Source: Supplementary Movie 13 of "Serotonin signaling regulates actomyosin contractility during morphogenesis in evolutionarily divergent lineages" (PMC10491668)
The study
The authors alter serotonin receptors, including the G protein-coupled receptor 5HT2A, in living Drosophila embryos and film the ectoderm during germ-band (axis) extension, looking at Myosin II, its regulators and cell behaviour.

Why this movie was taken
It follows one Myosin II regulator, myosin phosphatase, which dephosphorylates Myosin II. The grey signal is MBS::GFP, its GFP-tagged myosin-binding subunit. Top panel: control embryo. Bottom panel: embryo overexpressing wild-type 5HT2A (5HT2A++). MBS::GFP is GAL4-driven in both. Live 100X imaging; each frame is a maximum projection of 10 apical planes 0.5 µm apart, one frame every 30 s. The printed clock runs from -05:00 to 15:00 (min:sec); what time zero marks is not stated for this movie. Scale bar 10 µm. Embryo axes are not labelled in the frames; elsewhere the paper calls vertical junctions dorsal-ventral oriented.

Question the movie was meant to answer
How do the level and distribution of myosin phosphatase in ectoderm cells over time compare between control and 5HT2A-overexpressing embryos?

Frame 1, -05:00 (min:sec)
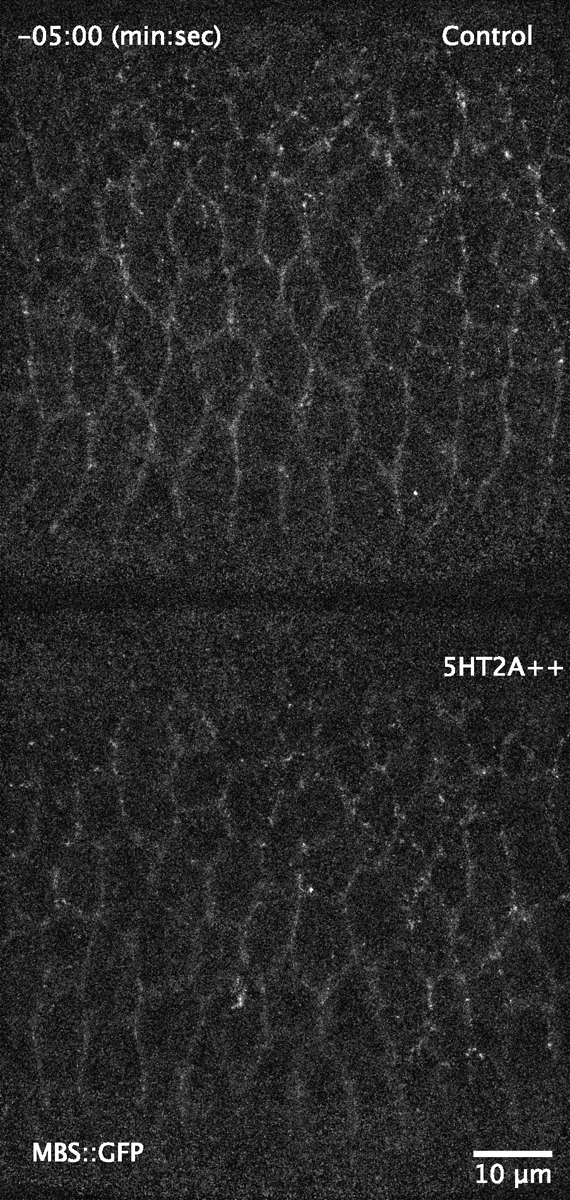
The ectoderm of the Drosophila embryo lengthens the body axis by shrinking its dorsal-ventral oriented junctions, which lets cells exchange neighbours. Myosin II supplies the pull. Rho1 and its kinase Rok switch it on by phosphorylating the regulatory light chain, and myosin phosphatase removes that phosphate. MBS, the subunit tagged here, targets and regulates the phosphatase's catalytic subunit, so MBS::GFP reports where the complex can be recruited, not how active it is. In this epithelium, GPCR signalling is known to raise Rho1 activity. The experiment asks whether excess 5HT2A also changes the brake on Myosin II, its level or its placement.

At this point both tissues hold MBS at the cell cortex: faint, patchy lines outline the cells, with scattered brighter puncta, and the cell interiors are dim. In both embryos the vertical, presumably dorsal-ventral, junctions carry slightly more signal than the transverse ones, roughly 15%, suggesting a mild planar bias of MBS, as Myosin II shows during extension. Many cells are tall along that axis. In other work, the invaginating mesoderm pulls on the ectoderm and stretches its cells dorsoventrally around the start of extension [PMC11081494], so their shape probably reflects that pull as well as little intercalation. Junctional MBS is already about a fifth weaker in the 5HT2A++ embryo, but with one embryo each and GAL4-driven expression this is only a starting baseline.

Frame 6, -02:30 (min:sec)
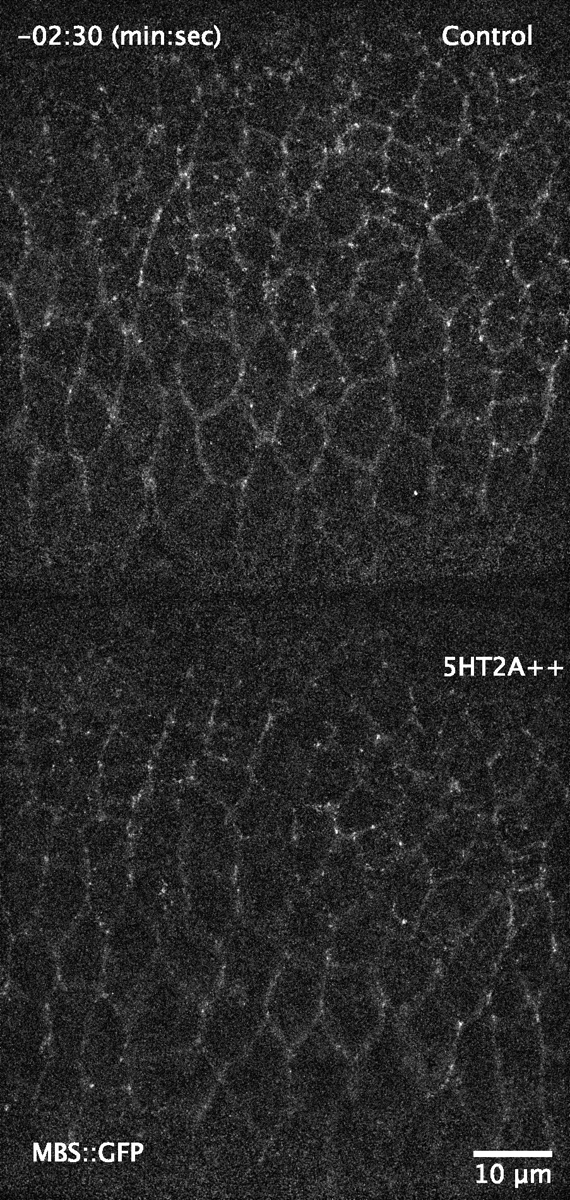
Both ectoderms are moving as sheets, sliding at roughly 3–5 µm per minute along the axis of the tall junctions while axial drift is just starting. In other work, the ectoderm moves ventrally like this as the mesoderm invaginates [PMC11081494], so that is the likely cause here, although the embryo axes are not labelled. Control cells meanwhile hold MBS around more of their perimeter. Outlines are more continuous, especially in the smaller, rounder cells on the side the tissue flows from, where transverse and oblique junctions and vertices now carry signal alongside the vertical ones. The phosphatase is therefore not restricted to the shrinking-type junctions, and the vertical bias noted earlier looks weaker in the control. Regions followed as they move also brighten, so cells are gaining cortical MBS rather than only being replaced by brighter neighbours. Recruitment as Myosin II builds up would do this, but so would accumulation of GAL4-driven protein.

The 5HT2A++ ectoderm gains less. Its junctions stay faint and broken, with scattered puncta, and many cells remain tall. Lower cortical MBS would weaken the brake on Myosin II, but reduced recruitment and reduced expression cannot be separated here. Bright puncta come and go between frames and show no lasting redistribution.

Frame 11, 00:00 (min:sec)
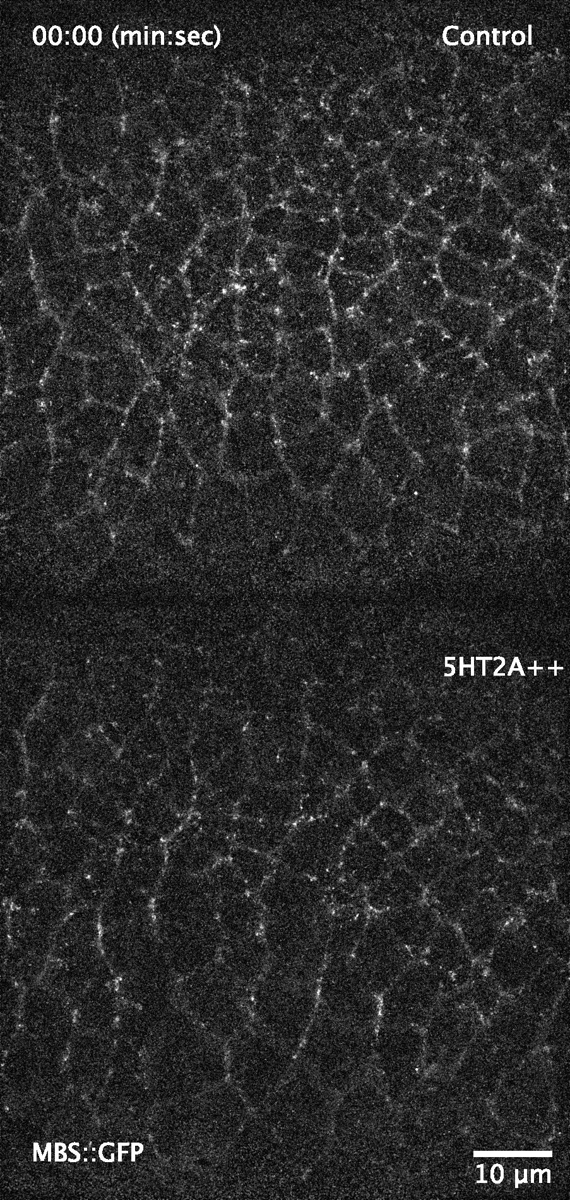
Both tissues now concentrate cortical MBS into clusters and stretches along junctions, which suggests that the phosphatase is recruited locally rather than spread evenly around each cell. The cells they outline are also less tall: vertical outline was about twice the length of transverse outline at the start and is now about 1.4 times, as expected if the dorsoventral stretch is relaxing and the axis is extending. In the control, many small cells are outlined on most sides, with patches at vertices and a few vertical junctions in neighbouring cells lining up into longer runs of signal. Myosin II is known to form such supracellular cables here, so the brake may be loading where the motor is. Without a myosin marker, that remains a guess.

The 5HT2A++ ectoderm changes in the same direction: several vertical junctions now carry short, bright MBS segments, and more small cells are outlined. Elsewhere its outlines remain fainter and more broken than the control's, so it can still localise MBS but shows less of it overall. In both embryos, regions followed with the flow gain signal, so cell replacement cannot be the whole explanation, though recruitment and rising expression remain alternatives. Individual clusters change between frames, and I cannot confirm a neighbour exchange.

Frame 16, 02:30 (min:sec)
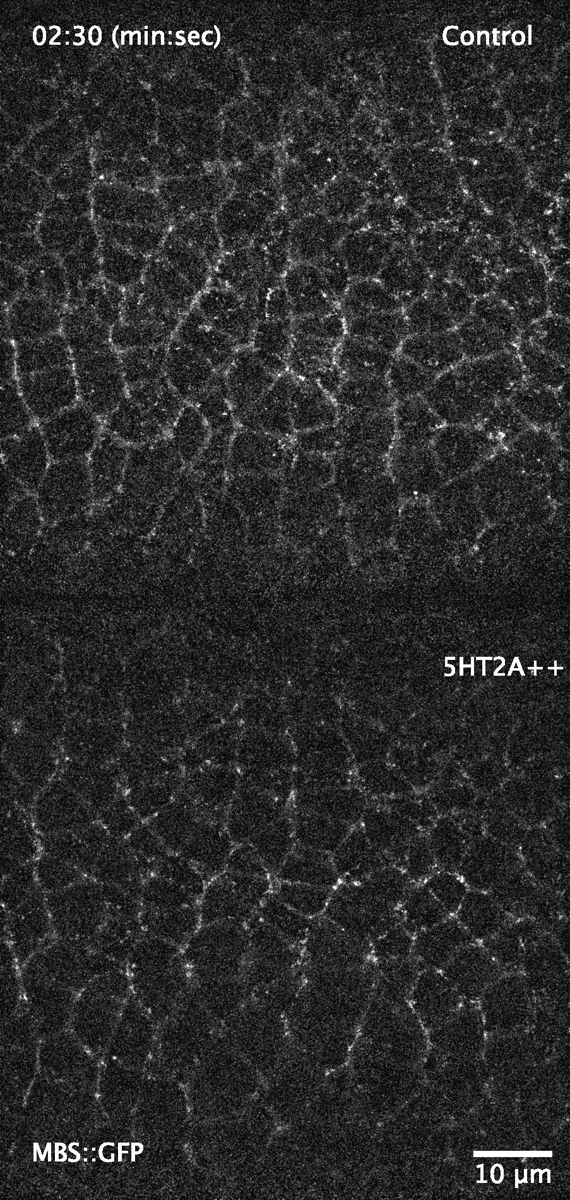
Control cells now hold MBS in a ladder-like pattern. The strongest signal follows vertical junctions that line up across several cells, while the transverse junctions between them are continuous but dimmer. Some of these runs can be followed over successive frames as the tissue flows, so they outlast the flickering puncta. The vertical bias I thought was fading in the control is therefore still present. In other work, Myosin II cables form on aligned junctions like these, so the phosphatase is probably enriched where the motor pulls. A brake placed there could let Myosin II turn over rather than lock into sustained contraction.

The 5HT2A++ ectoderm also fills in. More of its cells are outlined, with bright clusters around some small cells and along several vertical junctions. Its transverse junctions remain fainter and more broken than the control's, so the difference is in amount and continuity more than in polarity. Expression level could still explain that, and neighbour exchange remains unconfirmed.

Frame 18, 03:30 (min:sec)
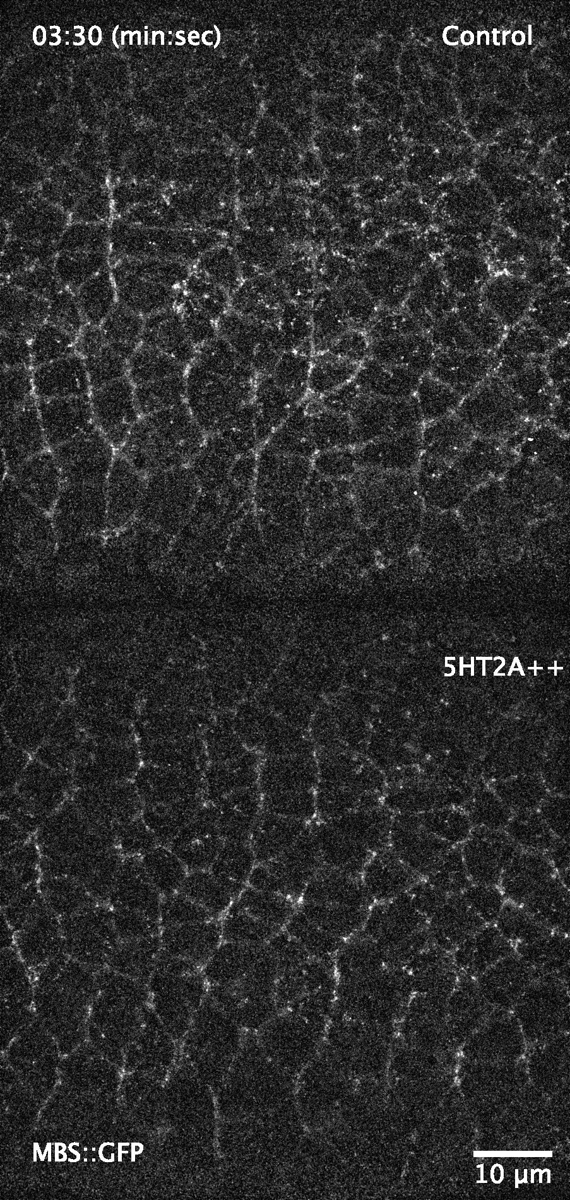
Both ectoderms keep MBS on aligned vertical junctions while clusters elsewhere turn over within a minute, so the phosphatase seems to have a longer-lived cable-like pool and a short-lived punctate one. In the control, vertical runs persist as the tissue flows. One long oblique run loses its upper part, and a knot of puncta appears near where that part had been. This could be local cortical contraction or MBS moving from junction to apical surface, but in a projection I cannot tell which. Transverse junctions still carry continuous, dimmer signal.

The 5HT2A++ cells now join MBS segments into longer vertical runs, one spanning several cells, while the bright clusters around small cells have largely faded. Their vertical bias is therefore clearer than before, although the transverse outlines remain weak. Excess receptor evidently does not prevent polarised placement of the phosphatase. The overall signal still looks lower than in the control, which could reflect weaker recruitment or simply lower expression.

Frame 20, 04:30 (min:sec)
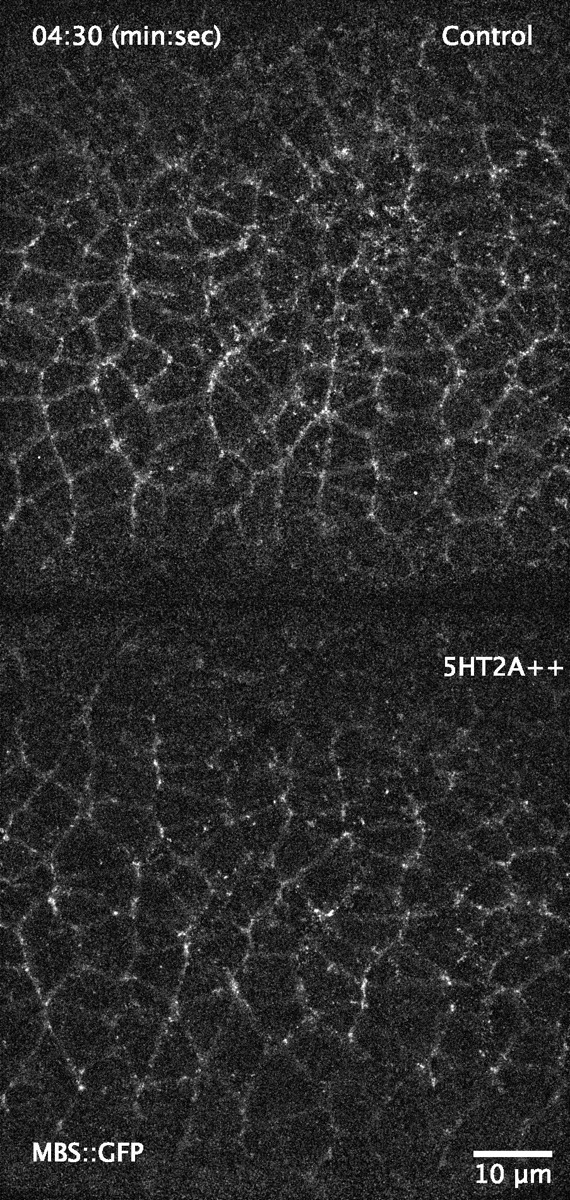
Control cells move MBS between apical clusters and junctions while the cable-like runs persist. The knot of puncta beside the left-hand vertical run is gone within 30 s, and junctional segments now mark that area. Just below, a short curved junction gains signal and becomes a long bright arc. Local recruitment or movement of junctions into the imaged planes could explain this. Below a central vertical run, several labelled junctions meet at one bright vertex. This resembles the rosettes that form when aligned junctions shrink together, but I cannot see one forming here.

The 5HT2A++ cells keep their vertical runs, though these look more angular and segmented, and transverse outlines stay weak. One bright cluster travels with the tissue for the full minute, so my claim that clusters turn over within a minute was too general. Both tissues still flow at roughly 4 µm per minute, but the direction has turned: the dorsoventral slide has slowed and the axial component now matches it in the control and mostly exceeds it in the 5HT2A++ embryo, as expected once extension takes over from the mesoderm's pull. The lower MBS signal with excess receptor persists.

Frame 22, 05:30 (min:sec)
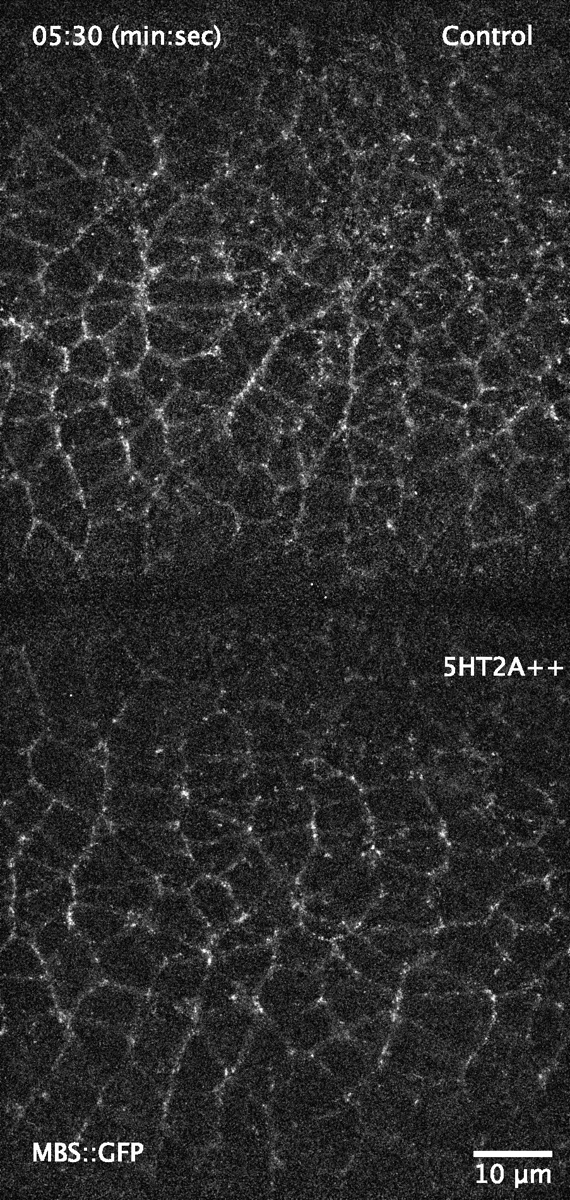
Control cells keep the phosphatase on contractile-looking junctions while the junctions themselves change shape. The curved arc straightens over the minute into a long oblique run, its lower bend fading as MBS stays strong along the upper part. A taut actomyosin junction would straighten this way, though neighbouring cells could also pull it out. The rosette-like vertex below the central run becomes less conspicuous as signal extends along the junctions above it, so it gives no evidence of a maturing rosette. Toward the upper right, puncta now spread across many apical surfaces while outlines weaken there, suggesting a medial-apical MBS pool, unless the imaged planes have shifted apically.

The 5HT2A++ cells keep several vertical runs, but MBS now also outlines some small cells completely and marks a few transverse junctions. My description of their transverse signal as uniformly weak is therefore too simple. The bright cluster I followed earlier thins out beside an oblique junction, so it was transient after all. Overall signal remains below the control's.

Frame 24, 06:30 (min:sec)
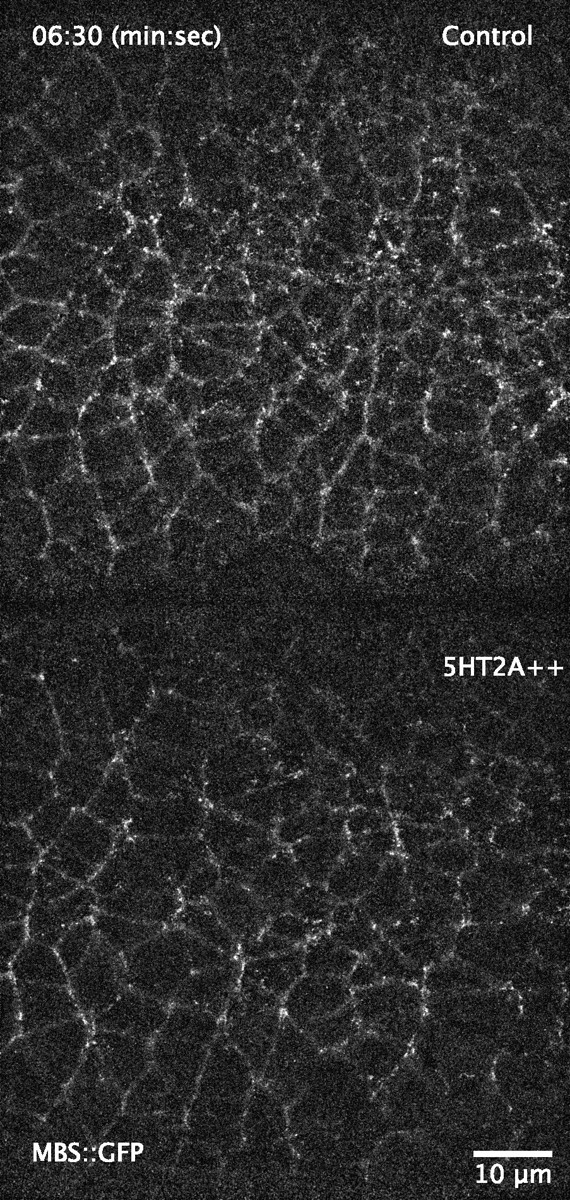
Control cells remodel their cortical MBS faster than their cable-like runs come apart. The oblique run I called taut bends within 30 s. It then breaks into segments, leaving its lower, more vertical part brightest, so its brief straightness is weak evidence for sustained tension. The vertical run beside the stack of flat cells becomes more angular but keeps MBS, and the dimmer transverse junctions persist. Toward the upper right, junctional outlines return while puncta stay dense nearer the centre. The apical MBS pool is therefore probably local and changing, as pulsed medial actomyosin is in this tissue, though a shift in imaged depth could also contribute.

The 5HT2A++ cells retain long vertical runs. A bright cluster at the lower end of one gives way to a segmented line, suggesting redistribution along the junction, while the small, fully outlined cell loses much of its outline. Both tissues flow on at about 3.5–4 µm per minute, now mainly along the body axis in the 5HT2A++ embryo and still along both axes in the control. Overall MBS remains lower with excess receptor, but its placement is still polarised.

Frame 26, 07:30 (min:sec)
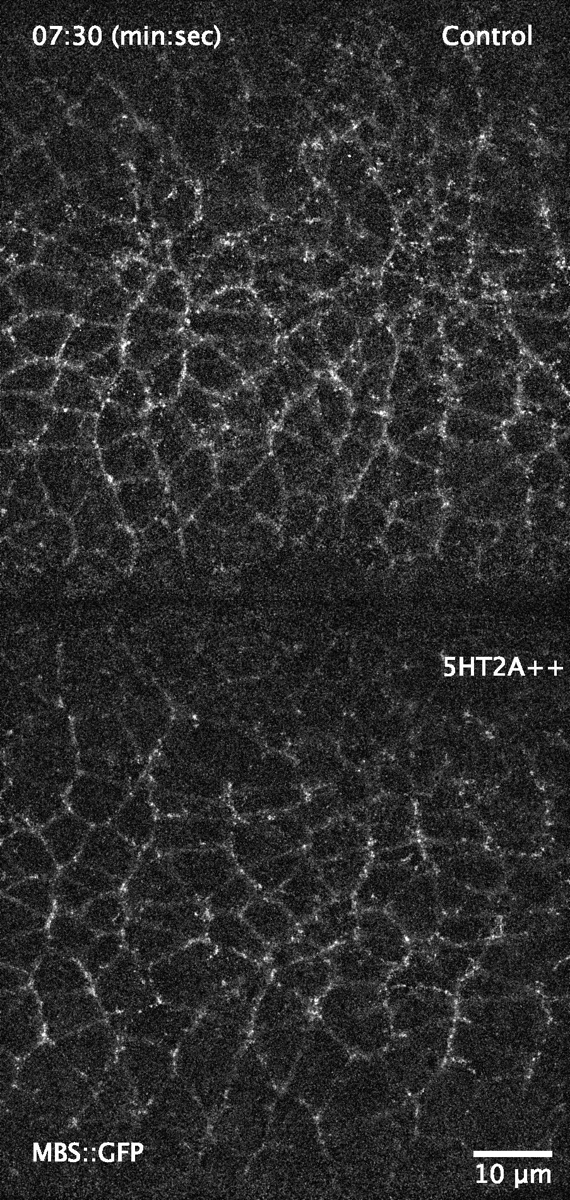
Control cells along one cable-like run draw their edges together, and one of them appears to lose its place on the run. Beside it, the stack of flat cells becomes wedge-shaped within the minute: their transverse junctions, spaced along the run before, now fan out from a narrow, MBS-rich vertex, while the uppermost bows into a bright arc. A tapered cell in the middle of the stack, whose tip still came to or close to the run two minutes ago, now ends roughly 2–4 µm short of it, and the cells above and below it meet along a short transverse junction. Shrinkage of its vertical edge followed by growth of a new axial junction would produce this, so it is a probable neighbour exchange, though a tilt in the imaged planes could exaggerate it. MBS at that vertex would put the brake where contraction is probably strongest. Apical puncta thin out near the centre as junctional outlines sharpen, and farther right a long beaded vertical run emerges, so the medial pool is again short-lived.

The 5HT2A++ cells redistribute MBS between runs: a long central run and a bright left-hand vertex fade, while a run toward the right strengthens. Small cells stay outlined by thin signal. Overall MBS remains lower than in the control, but still polarised.

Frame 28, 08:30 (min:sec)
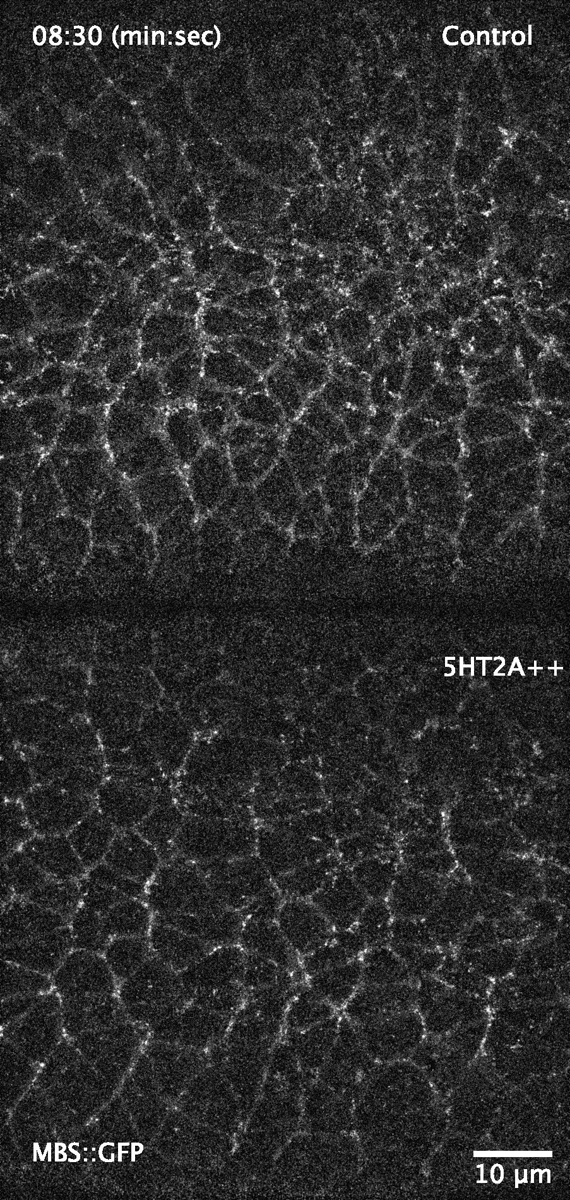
Control cells keep MBS loaded on one cable-like run while the shapes beside it partly relax. The flat cells that fanned from a narrow vertex are again stacked along a straight, brighter run, their transverse junctions spaced apart, so the fan itself was reversible. The tapered middle cell does not visibly return to the run, however: the cells above and below it still appear to meet between it and the cable, which favours a lasting exchange over a passing change in imaged plane. Farther right, a vertical run becomes continuous by 08:00, then breaks into segments as puncta spread over the apical surfaces above and beside it. The medial pool has thus returned within a minute of thinning, probably with pulsed actomyosin, though an apical shift of the planes could contribute.

In the 5HT2A++ ectoderm, a bright cluster carried along with the tissue resolves into a star-shaped vertex where several labelled junctions meet. Contracting junctions could gather this way, but no neighbour exchange is visible. Nearby, a long oblique run strengthens while the right-hand run shortens. MBS remains polarised and generally weaker than in the control. In both embryos the dorsoventral slide has almost stopped, to under 1 µm per minute, and the cells now travel mainly along the body axis at 2–3.5 µm per minute.

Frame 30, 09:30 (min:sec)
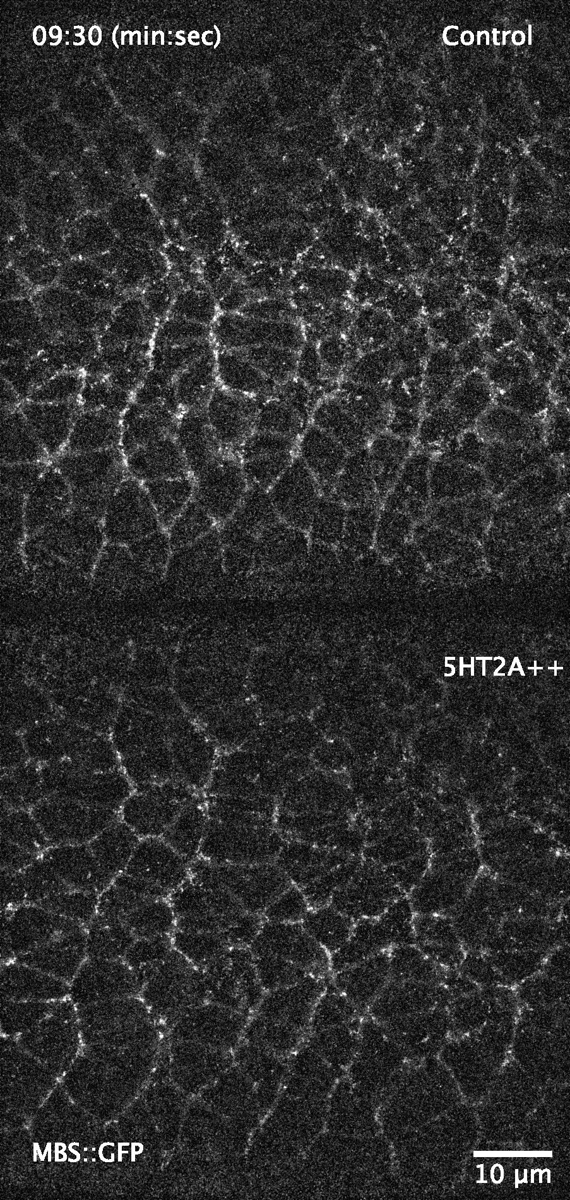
Control cells consolidate junctional MBS into two neighbouring cable-like runs. The run beside the flat cells stays bright, with those cells still stacked, and by 09:30 its signal turns onto the lowest transverse junction, forming a hook. The next run to its left joins from segments into a long, almost continuous line. The cells still in contact with the first run keep broad edges on it, and the tapered middle cell stays off it. The phosphatase can therefore load strongly along a cable whose junctions are not visibly shrinking at that moment, probably because MBS tracks cortical myosin or Rho1 signalling rather than junction shrinkage itself. Farther right, a long run sharpens at 09:00 and then thins, while apical puncta become sparser toward the top and gather into patches near junctions.

The 5HT2A++ cells link MBS into angular chains around larger cells, including several oblique and transverse junctions. The star-shaped vertex dims within the minute, giving no sign of a maturing rosette, and the oblique run I described as strengthening thins into a beaded line. Its better chains approach the control in continuity, but overall signal remains lower.

